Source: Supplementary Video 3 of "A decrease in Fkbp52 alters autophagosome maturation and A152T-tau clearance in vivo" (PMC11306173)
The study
The authors made a zebrafish loss-of-function mutant of fkbp4, the gene for the immunophilin Fkbp52, and used live embryos to test what this protein does in axonal vesicle transport, autophagy and the clearance of pathogenic Tau.

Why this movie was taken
It belongs to a set comparing wild-type, fkbp4+/- and fkbp4-/- embryos; the file number and length fit the fkbp4-/- (homozygous mutant) embryo. The embryo was injected at the one-cell stage with a plasmid expressing Lamp1-mEGFP in neurons (HuC promoter), then anaesthetised, embedded in agarose and filmed by confocal microscopy at 48 hours post fertilisation. Green marks Lamp1-positive endolysosomal vesicles along an axon in the spinal cord. Single panel, lateral view, anterior left, dorsal up. The white arrow and red arrowhead were added by the authors, each to point out a vesicle they followed. One frame every 650 ms, about 40 s in total; no clock or scale bar in the frames.

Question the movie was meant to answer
How do Lamp1-positive vesicles behave along the axon in an embryo lacking Fkbp52, in which directions do they move, if at all, and how fast?

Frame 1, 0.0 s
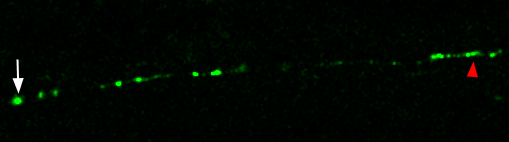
This spinal neuron keeps its degradative organelles spread along a thin axon, and Lamp1-mEGFP in their membranes lets us follow them. Lamp1 marks late endosomes and lysosomes, along with carriers that are not yet fully degradative [PMC8932522], so the signal reports identity, not acidity or enzyme activity. In other axons, kinesins carry such vesicles outward along microtubules, while dynein-dynactin hauls them toward the cell body, where much of the degradation is completed. Vesicles often pause or reverse as these motors compete or tracks are obstructed. Fkbp52 could matter here because, in other work, it associates with dynein, binds Tau and affects lysosome positioning under stress [PMC8836061]. By the authors' caption this embryo is fkbp4-/-, so the test is whether vesicles still travel, which way and how fast.

At the start, the axon is clearly stocked with vesicles, unevenly: a large, bright one at the anterior end (arrow), scattered ones behind it, a sparse middle stretch and a crowded posterior segment (arrowhead). In the anterior half, one compact vesicle lies near an elongated body that is probably two touching vesicles, or one tubular endolysosome. A single frame cannot separate parked from moving vesicles. The cell body is out of view, but the caption labels the arrow's vesicle anterograde and the arrowhead's retrograde.

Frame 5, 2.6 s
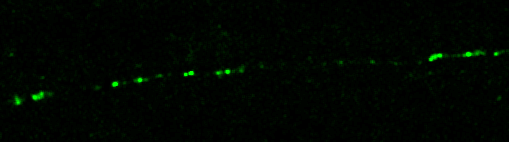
Vesicle transport is running both ways along this axon, so loss of Fkbp52 has not stopped it. The bright vesicle at the arrow was probably two overlapping ones: a compact vesicle separates and runs posteriorly, hesitates between 1.3 and 2.0 s, then moves on, while a dimmer one stays behind. Because the authors call the arrow vesicle anterograde, posterior here should mean away from the cell body. Fission is possible but less likely, since nothing tubular links the two. The runner closes on neighbours that are nearly still or creeping anteriorly; contact here does not show fusion.

Further along, a bright pair shifts anteriorly while a single vesicle appears to pass it heading posteriorly, though 650 ms sampling leaves identities uncertain where they overlap. If this is one axon with uniformly oriented microtubules, both kinesin and dynein must be working; two bundled axons could also explain it. In the posterior cluster, the brightest bodies barely move, perhaps tethered or held between opposing motors, but a small vesicle runs posteriorly between them until it reaches the bright body beside the arrowhead, and another creeps anteriorly toward the same place.

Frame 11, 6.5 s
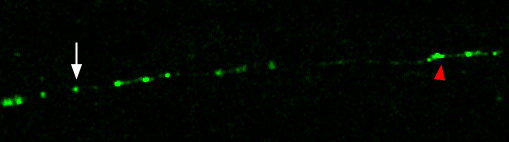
The axon's endolysosomes now make sustained runs both ways, so motors remain processive in the absence of Fkbp52. From 3.2 s the arrow vesicle travels posteriorly at a fairly steady pace, while a companion that overlapped it soon parks and a small neighbour moves anteriorly into the cluster. A much dimmer vesicle ahead of it outruns it posteriorly, in long even steps. The arrowhead vesicle leaves a bright body that stays put and runs anteriorly to the next cluster, where it can no longer be resolved; that is arrival, not proof of fusion. A small vesicle had just run posteriorly into the same bright body, so its identity rests on the authors' marking. It covers about three quarters of the arrow vesicle's distance.

In mid-axon, two vesicles run anteriorly one after the other, the first reaching a nearly stationary one, while another continues posteriorly. At the anterior edge of the posterior group, a small vesicle moves out anteriorly until 5.2 s, then probably slips back to wait beside the group, a short reversal. Movers and parked vesicles side by side suggest differences in each vesicle's motors or tethering, rather than an axon-wide block.

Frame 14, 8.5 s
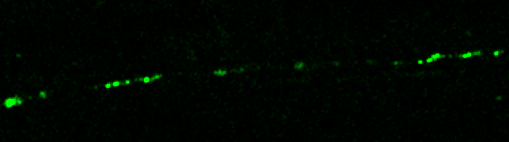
Individual endolysosomes in this fkbp4-/- axon are still being carried steadily. The vesicle marked until 6.5 s advances posteriorly by nearly equal steps at each frame, with no pause or reversal, until it closes on a nearly stationary neighbour. The two remain resolvable at 8.5 s, so they have not fused.

From the other side, a vesicle runs anteriorly toward a bright one, covering roughly two-thirds of the marked runner's distance per frame and shortening its step as it joins the group. A smaller vesicle emerges on that group's anterior side and continues anteriorly; overlap leaves its identity uncertain. In mid-axon, a dim vesicle keeps travelling posteriorly, with less even steps.

The posterior cluster is not a dead end: a small vesicle there waits, then departs anteriorly, and a second separates behind it. Either could be the arrowhead vesicle, perhaps delayed by crowding or changing motors. The cluster's separation into distinct vesicles fits reversible crowding better than fusion.

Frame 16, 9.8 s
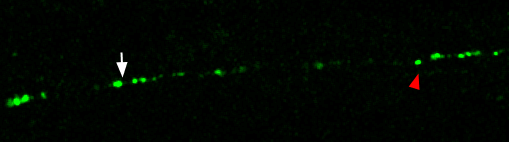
The axon's two marked endolysosomes now stall where they meet neighbours, while transport continues around them. The arrow vesicle, travelling posteriorly, overlaps the nearly stationary vesicle it was approaching, and a small one just posterior probably joins from the other side. By 9.8 s they form a single oval that has hardly moved. Docking or crowding on shared microtubules could halt them; fusion is possible, but they may simply be too close to resolve.

At the arrowhead, a vesicle pauses until the one behind catches up. They too become unresolvable, then shift slightly anteriorly together.

Elsewhere, motors keep working in both directions: the dim mid-axon vesicle makes two nearly equal posterior steps, a small vesicle leaves the group beyond the arrow posteriorly, and a brighter one separates from that group anteriorly. The crowded anterior-end cluster also strings out posteriorly. These halts therefore look local rather than axon-wide, and wild-type axons could show them too.

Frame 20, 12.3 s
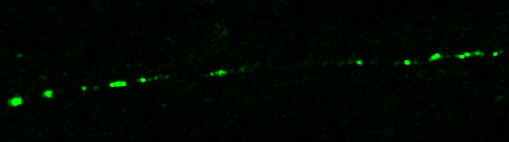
The crowded endolysosome group at the former arrow behaves like a crossing point, where vesicles leave as others arrive. A small vesicle leaves its anterior side at 10.4 s and keeps running anteriorly, overlapping a dim stationary vesicle that reappears behind it at 12.3 s; obstacles can evidently be passed. Another small vesicle joins from posterior by 11.0 s, and the oval then draws out into three lobes. This favours overlapping separate vesicles over fusion, although the leaving one's identity is uncertain.

At the former arrowhead, two bodies are briefly resolved again at 10.4 s, then become one compact spot creeping anteriorly, so fusion remains unproven.

Long-range transport continues: the once-dim mid-axon vesicle takes nearly equal posterior steps throughout, while another runs posteriorly into the stationary mid-axon group. From the anterior cluster, one vesicle moves posteriorly, pauses, then meets a neighbour; together they shift further. Motor drive thus persists both ways in this fkbp4-/- axon, with local pauses.

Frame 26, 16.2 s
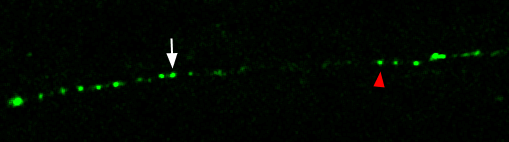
The stalled groups now come apart and their vesicles go separate ways, so the halts at 9.8 s were mostly reversible crowding. The trio divides three ways: the new arrow vesicle runs posteriorly without pausing, the middle one stays, and the third creeps anteriorly, gathering pace. The runner overlaps the parked bright vesicle at 14.3 s; afterwards only a dim vesicle remains there and a bright oval travels on, resolving by 16.2 s into the arrow vesicle and a trailing one. The parked vesicle probably resumed transport alongside it.

At the arrowhead, the compact spot splits, arguing against fusion there. Its marked vesicle runs anteriorly, halts from 14.3 to 15.6 s as the steady mid-axon vesicle passes posteriorly, then resumes, covering about half the arrow vesicle's distance. Near the anterior cluster, another opposing pair also appears to cross. Vesicles can thus pass in this fkbp4-/- axon, perhaps on separate microtubules, though encounters may cost time.

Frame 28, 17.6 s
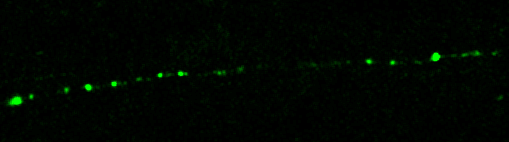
Stop-and-go transport dominates here, with vesicles in this fkbp4-/- axon stalling and restarting individually. The arrow vesicle, which had been running posteriorly, stops until 16.9 s, even slipping back slightly, then resumes with a full step and nearly touches a small vesicle creeping anteriorly. Its trailing partner stays behind, so the two travelled close together without being fused or lastingly linked. An axon-wide motor failure would not release one and hold the other; local tethering or competing motors probably would.

The arrowhead vesicle keeps running anteriorly and lengthens its step, while its follower barely creeps. The steady mid-axon vesicle runs posteriorly into the bright posterior group and can no longer be resolved, its long run ending, at least visibly, at a crowded site.

Near the anterior end, two oppositely moving vesicles meet, touching at 16.9 s and forming one spot by 17.6 s. Whether they cross, stall or fuse is still open. Another vesicle slows as it nears the large anterior cluster.

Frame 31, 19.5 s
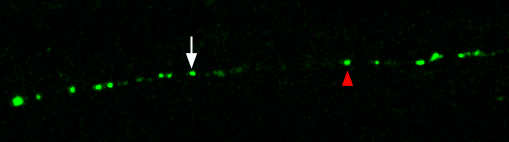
Encounters now resolve into crossings, so two-way transport in this fkbp4-/- axon tolerates traffic. A small vesicle that was just posterior to the arrow vesicle passes to its anterior side by 18.2 s and runs toward the parked former partner, while the arrow vesicle takes a short step and then regains a longer posterior stride. The meeting near the anterior end also ends with two vesicles separating on opposite sides, which makes fusion unlikely. The anterior-going one then meets another vesicle, and by 19.5 s the two cannot be resolved. The vesicle that had slowed near the large anterior cluster turns back at 18.2 s, before touching it, and heads posteriorly: a reversal of a single, well-separated vesicle, so its balance of motors has probably switched.

The bright posterior group splits three ways: one part stays, one leaves anteriorly, and a small vesicle exits posteriorly. That exit probably continues the steady mid-axon vesicle's run, so its apparent end at 17.6 s was likely only overlap.

The arrowhead vesicle runs anteriorly with nearly equal steps, now faster than the arrow vesicle, and its follower has restarted too. A dim, fast posterior runner probably overlaps it at 19.5 s. Differing speeds and individual restarts fit vesicle-level motor control.

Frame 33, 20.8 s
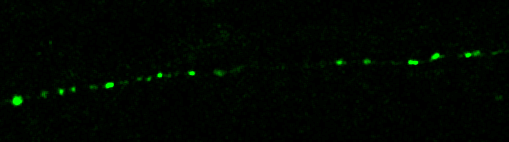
The axon pauses its arrow vesicle again while traffic keeps flowing past other parked endolysosomes, so stalling in this fkbp4-/- axon still looks vesicle-specific. The arrow vesicle does not move, having been in a posterior stride just before. The small vesicle it crossed probably runs through the parked former partner, which brightens at 20.2 s and dims as a spot beyond it brightens. Stationary neighbours therefore do not always block the axon.

Near the anterior end, the spot that could not be resolved at 19.5 s splits: one vesicle runs anteriorly and the other hardly moves, arguing against fusion. Just posterior, a vesicle runs into a stationary one, and the two remain an unresolved oval.

The arrowhead vesicle advances anteriorly at only about half its previous pace, and its follower now slightly outpaces it. A dim spot between them at 20.2 s fits the posterior runner having passed the arrowhead vesicle, so that crossing may have cost it speed. Farther posteriorly, opposing movers leave the parked vesicle between them, so runs continue in both directions.

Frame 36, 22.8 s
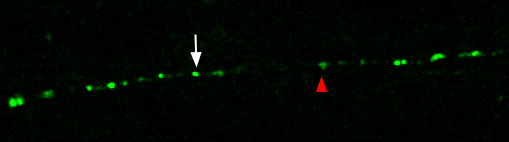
The arrow vesicle stays stalled with open axon beyond it, so crowding alone does not explain the pause. It creeps posteriorly by about its own width, short of the next dim neighbour, while its former partner remains parked. It has stopped where a small anterior-going vesicle also halted from 14.3 to 16.9 s, which points to something local at this spot, such as an unlabelled organelle or a tether, though balanced opposing motors remain possible.

The arrowhead vesicle still moves anteriorly: it takes one long step, then slows, its steps shrinking to about a third. Its follower advances once and then stops, as a dim spot appears on its posterior side and continues posteriorly. That is probably the earlier posterior runner passing it. Farther posteriorly, an elongated body resolves into two vesicles that move anteriorly together, close but not fused.

The small vesicle that passed the parked partner probably continues anteriorly past a dim stationary one, in nearly equal steps. Near the anterior end, two vesicles merge optically while another runs posteriorly, and the large cluster becomes two-lobed. Transport in this fkbp4-/- axon thus remains bidirectional, with speed set vesicle by vesicle.

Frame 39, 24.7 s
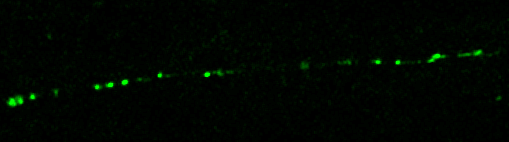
The axon releases its arrow vesicle from the long stall: it creeps posteriorly until 24.1 s, then takes a clearly longer step to the edge of the dim neighbour. No neighbour visibly cleared its path, so a weakened tether or a shift in motor balance probably freed it; one step cannot show a sustained run.

The arrowhead vesicle regains its anterior stride for two steps, then slows again, while its follower advances into a dim elongated patch. Farther posteriorly, the pair that moved together separates: the leader keeps running anteriorly, the other slows almost to a stop. A small vesicle emerges behind them and runs posteriorly into the next group, nearly twice as fast as the leader. It lies on the straight path of the dim runner first seen beside the arrow vesicle, so probably one vesicle has crossed about three-quarters of the visible axon in some 22 s without a clear stop, past both parked and opposing vesicles. The stalls are therefore not imposed on every vesicle by the track.

Near the anterior end, both optical mergers resolve. One yields two vesicles moving oppositely; the other leaves a parked vesicle while a bright one departs posteriorly as a small anterior-going one arrives. Both favour overlap over fusion in this fkbp4-/- axon, although identities within the overlaps stay uncertain.

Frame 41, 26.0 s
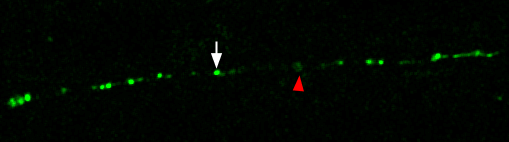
Endolysosome runs in this fkbp4-/- axon keep shortening and restarting independently. The arrow vesicle continues its posterior escape for two more steps, the second shorter, and presses into the dim neighbour without visibly clearing it; crowding or competing motors could slow it, and overlap does not show fusion. The arrowhead vesicle makes one clear anterior step, then almost stops, looking dimmer and broader, probably because it leaves the focal plane rather than losing Lamp1.

Farther posteriorly, the vesicle that had nearly stopped restarts and lengthens its step, closing on its former leader, which moves anteriorly more slowly. The leader's pace does not set its own, so the two probably have separate motor drive.

Near the anterior end, a vesicle running posteriorly closes on a nearly stationary one while a brighter vesicle beyond slows. Another creeps anteriorly to the edge of the large cluster but remains resolvable, so transport persists both ways, mostly in short steps.

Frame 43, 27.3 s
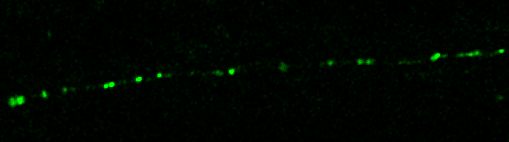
The arrow vesicle now breaks free of its dim neighbour, so that contact was an obstacle it could pass rather than a fusion. It takes two nearly equal posterior steps, and a dim body is left on its anterior side, though overlap hides whether this is the same neighbour. Motor drive has evidently become sustained again after the long stall.

The arrowhead vesicle, still dim and broad, resumes anteriorly with two steps about as long as the arrow vesicle's, while its follower moves more slowly the same way. Behind them, the trailing vesicle of the pair catches its leader, then drops to the leader's pace. This weakens my suggestion that the leader has no influence; crowding or a transient link could now pace it.

Near the anterior end, a bright vesicle leaves the large cluster posteriorly while a dim one probably runs fast the opposite way. Another takes one posterior step and stops beside a neighbour. Motion in this fkbp4-/- axon thus remains bidirectional and individually timed.

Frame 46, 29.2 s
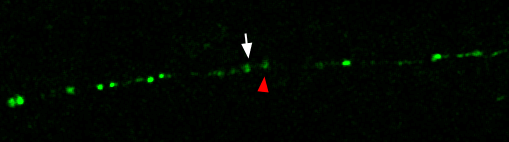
The two marked endolysosomes approach each other along the same stretch of axon, so motors are again driving opposite runs side by side. The arrow vesicle takes two nearly equal posterior steps and then one about two-thirds as long, while the arrowhead vesicle lengthens its anterior steps after a short first one. Their gap shrinks to about a third, but they have not met. The arrow vesicle also grows dimmer and broader as it nears the arrowhead vesicle, which supports a focus change along this part of the axon over loss of Lamp1. A dim vesicle is left behind it.

The paired vesicles behind become one compact spot that keeps moving anteriorly, so a link or fusion is possible but unproven. Toward the anterior end, another pair merges optically, then separates widely, with brightnesses exchanged as if they had crossed. The vesicle that left the anterior cluster reaches a parked one, and a single dimmer body edges posteriorly. Opposing transport thus persists in this fkbp4-/- axon.

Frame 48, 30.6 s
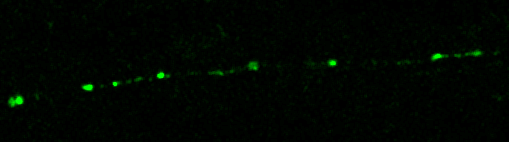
The two marked endolysosomes meet head-on, and the encounter seems to cost the posterior-going one its stride. Both take similar steps toward each other and touch at 29.9 s, then become a single broad body at 30.6 s, near where the arrow vesicle already was. Had both kept pace they should have swapped places and stayed resolvable, so probably the arrow vesicle halted while the arrowhead vesicle drew over it. Contact between opposing motors or their shared track could do this; fusion cannot be judged until they separate or travel as one.

Farther posteriorly, the compact spot continues anteriorly with slightly longer steps. Near the anterior end, the dim body resolves into two, so the arrival at 29.2 s was not fusion. At least the posterior one advances, meeting an anterior-going vesicle in a bright oval. Another vesicle barely moves, then jumps posteriorly onto a parked neighbour. Transport in this fkbp4-/- axon remains bidirectional, punctuated by encounters.

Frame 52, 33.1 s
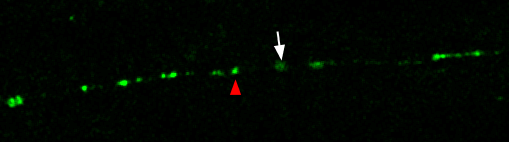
The head-on meeting resolves as a crossing, so opposing runs can pass in this fkbp4-/- axon without the vesicles staying joined. Two bodies separate by 31.2 s and move apart, and the simplest reading is that each kept its direction. The arrow vesicle's first step is short, then its posterior stride lengthens, most clearly at 33.1 s, so the encounter probably delayed it only briefly. The arrowhead vesicle leaves anteriorly at once but slows almost to a stop near a dim group, where crowding or a shift in motor balance could hold it. It sharpens while the arrow vesicle fades, which again fits focus along the axon rather than Lamp1 change. Its former follower, now faint, runs anteriorly toward the arrow vesicle and reaches it by 33.1 s.

Behind them, the compact spot continues anteriorly, then elongates, possibly as its pair separates. Near the anterior end, the bright oval splits: one vesicle waits before stepping anteriorly, while the other runs posteriorly into a parked vesicle. Both then appear to move on together, suggesting that the parked one restarted. Another overlap nearby resolves into two, again arguing against fusion.

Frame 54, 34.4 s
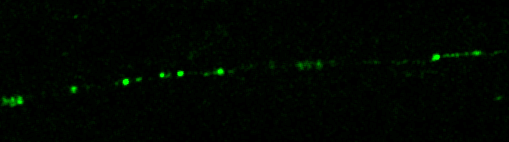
The arrow vesicle passes through a second run of opposing traffic. The faint anterior-going vesicle that met it at 33.1 s separates on its anterior side and keeps moving anteriorly, while the fainter body beside it continues posteriorly toward the elongated body ahead. Because the anterior-going one was already approaching before they met, crossing is more likely than a reversal. The compact spot comes apart into two, one edging anteriorly and one nearly parked, so its pair had not fused; by 34.4 s the arrow vesicle overlaps the anterior-going member, which makes its identity uncertain.

Motors re-engage on the arrowhead vesicle, so its near-stop at 33.1 s was only a pause. It makes two anterior steps, the second slightly shorter, while dim spots become visible on its posterior side, so crowding there slows it at most briefly. A dim vesicle running posteriorly with lengthening steps nearly reaches it from the other side.

Nearer the anterior end, one vesicle moves anteriorly in equal steps and the brighter member of a pair departs posteriorly, leaving its partner parked. Release therefore remains vesicle by vesicle in this fkbp4-/- axon.

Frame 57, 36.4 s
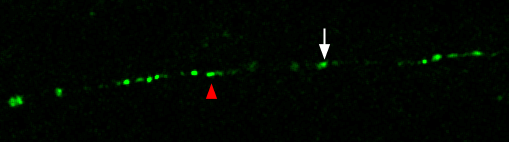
The axon still carries its arrow vesicle posteriorly: the authors' arrow returns to a vesicle at the posterior end of the elongated mid-axon body, as expected for the continued run. That body resolves by 35.8 s into a compact bright part, where the arrow vesicle overlaps the parked member of the former pair before stepping posteriorly, and a dim vesicle, the pair's other member, that edges anteriorly. Overlap hid the handover, so identity rests partly on the authors' tracking.

The arrowhead vesicle, which had slowed, lengthens its anterior steps again. The dim posterior runner merges with it optically; a faint body on its posterior side afterwards suggests another passing. A bright vesicle that had moved in short steps accelerates posteriorly toward it, closing more than half the gap.

Nearer the anterior end, a vesicle probably leaves a parked partner posteriorly and nears one creeping anteriorly. In the posterior group, a small vesicle leaves a parked bright one anteriorly, then slows. Both releases again fit individual motor engagement or untethering in this fkbp4-/- axon.

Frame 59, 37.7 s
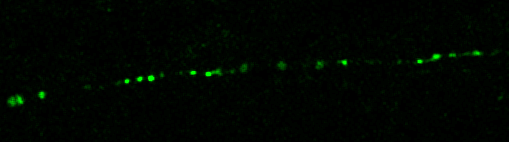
Motors now carry the arrowhead vesicle through another head-on encounter with little visible delay, unlike the meeting at 30.6 s. It and the bright posterior-going vesicle form one spot at 37.0 s, then separate by nearly equal distances. Their brightnesses and spacing fit each keeping its direction and pace, more simply than both reversing, so encounters in this fkbp4-/- axon do not always cost time.

The arrow vesicle sustains its posterior run in two similar steps, leaving a dim, nearly stationary body behind. It covers a small dim vesicle at 37.0 s, and a faint spot trailing it afterwards suggests that it passed this obstacle too. Between the two marked vesicles, another dim body moves anteriorly at an even pace.

Nearer the anterior end, the converging pair becomes one spot that barely shifts, leaving stall or fusion unresolved. Another vesicle leaves a parked partner posteriorly, while one approaches the large anterior cluster in steady steps.

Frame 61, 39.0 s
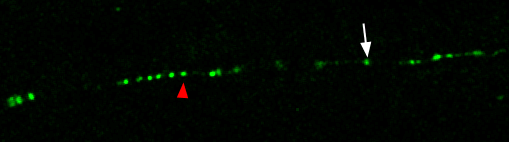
Transport stays active in both directions as the movie nears its end, so loss of Fkbp52 has not prevented long-range endolysosome movement here. The arrow vesicle runs posteriorly in two nearly equal steps, crossing open axon at a steady pace, while two small vesicles beyond it creep anteriorly, the leader slowing.

The arrowhead vesicle keeps moving anteriorly, but its second step is only about half its first. Its former opponent pauses, then edges posteriorly, so each may now be losing time to crowding or motor competition that was not obvious at 37.7 s.

Just anterior, the merged pair comes apart, which argues against fusion: a bright vesicle leaves posteriorly in long steps and closes on the arrowhead vesicle. The earlier runner probably passes the remaining partner, leaving separate spots, although identities are uncertain. Another vesicle lengthens its steps toward the large anterior cluster, without yet joining it. The authors' wild-type axon shows the same mixture of opposite runs, pauses and parked vesicles, so none of these is peculiar to the mutant; without scale bars, whether speeds differ stays open.

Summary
Motors carry Lamp1-positive endolysosomes both ways along this spinal axon, with each vesicle starting and stopping largely on its own schedule. By 2.6 s, vesicles were running posteriorly and anteriorly past parked ones. The arrow vesicle ran posteriorly, stalled among neighbours from about 9 to 13 s, then nearly stopped from 19.5 to 24.1 s with open axon ahead. It met the arrowhead vesicle at 30.6 s, and the two probably crossed by 33.1 s. The arrowhead vesicle, running anteriorly, also paused repeatedly, but met another opponent at 37.0 s with little delay. Between 0 and 39.0 s, the arrow vesicle covered about two-thirds of the visible axon and the arrowhead vesicle somewhat less. A much dimmer vesicle probably crossed three-quarters of it between 2.6 and 24.7 s without a clear stop, nearly twice as fast as the arrow vesicle's average. Another vesicle reversed at about 18 s near the anterior cluster. Crowded groups mostly came apart again, favouring overlap over fusion, while some vesicles stayed parked. Motor engagement, tethering and local obstacles probably set the pace together. Degradation itself was not visible, because Lamp1 does not report acidity or enzyme activity.

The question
The movie answers partly. Lamp1 vesicles clearly move in both directions in this fkbp4-/- axon, so Fkbp52 is not essential for such transport. The authors label the posterior-going arrow vesicle anterograde and the anterior-going arrowhead vesicle retrograde; the cell body itself is out of view. Marked positions at 0, 22.8 and 39.0 s show long opposite displacements; 30.6 to 33.1 s shows the probable crossing. Averaged with pauses, the arrow vesicle covered about 1.8% of the visible axon per second and the arrowhead vesicle about 1.5%, five-sixths as fast, but two selected vesicles cannot establish a directional difference. Without a scale bar, absolute speed is unavailable. The authors' wild-type and fkbp4+/- movies also show opposite runs, pauses, crossings and parked vesicles, so these are not peculiar to the mutant; whether loss changes speed or pausing needs calibrated comparison of many axons.

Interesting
First, opposing vesicles pass with variable delay: the arrow vesicle probably lost time at 30.6 s, whereas the encounter at 37.0 s cost little and the dim fast runner passed many vesicles without a clear stop. Separate microtubules could allow free passing and shared ones cause delays; a smaller vesicle might also pass more easily. I am fairly sure of passing, less sure of individual identities. Two-colour or photoconverted vesicles with faster imaging and labelled microtubules would test this.

Second, the arrow vesicle stalled in apparently open axon (19.5 to 24.1 s), where a small anterior-going vesicle had also halted from 14.3 to 16.9 s. The shared place is clear and hints at a local tether or unlabelled obstacle; balanced motors or coincidence remain possible. Imaging mitochondria, ER and dynein alongside Lamp1, in mutants and siblings, could separate these.

Third, some sites kept vesicles throughout: the large anterior cluster, a mid-axon site and the bright posterior group, while others came and went. Wild-type axon has such sites too. These may be docking sites, such as branch points or organelle contacts. Persistence is clear, function uncertain. Longer imaging with a membrane label, photobleaching to measure exchange, and acidity probes would test it.

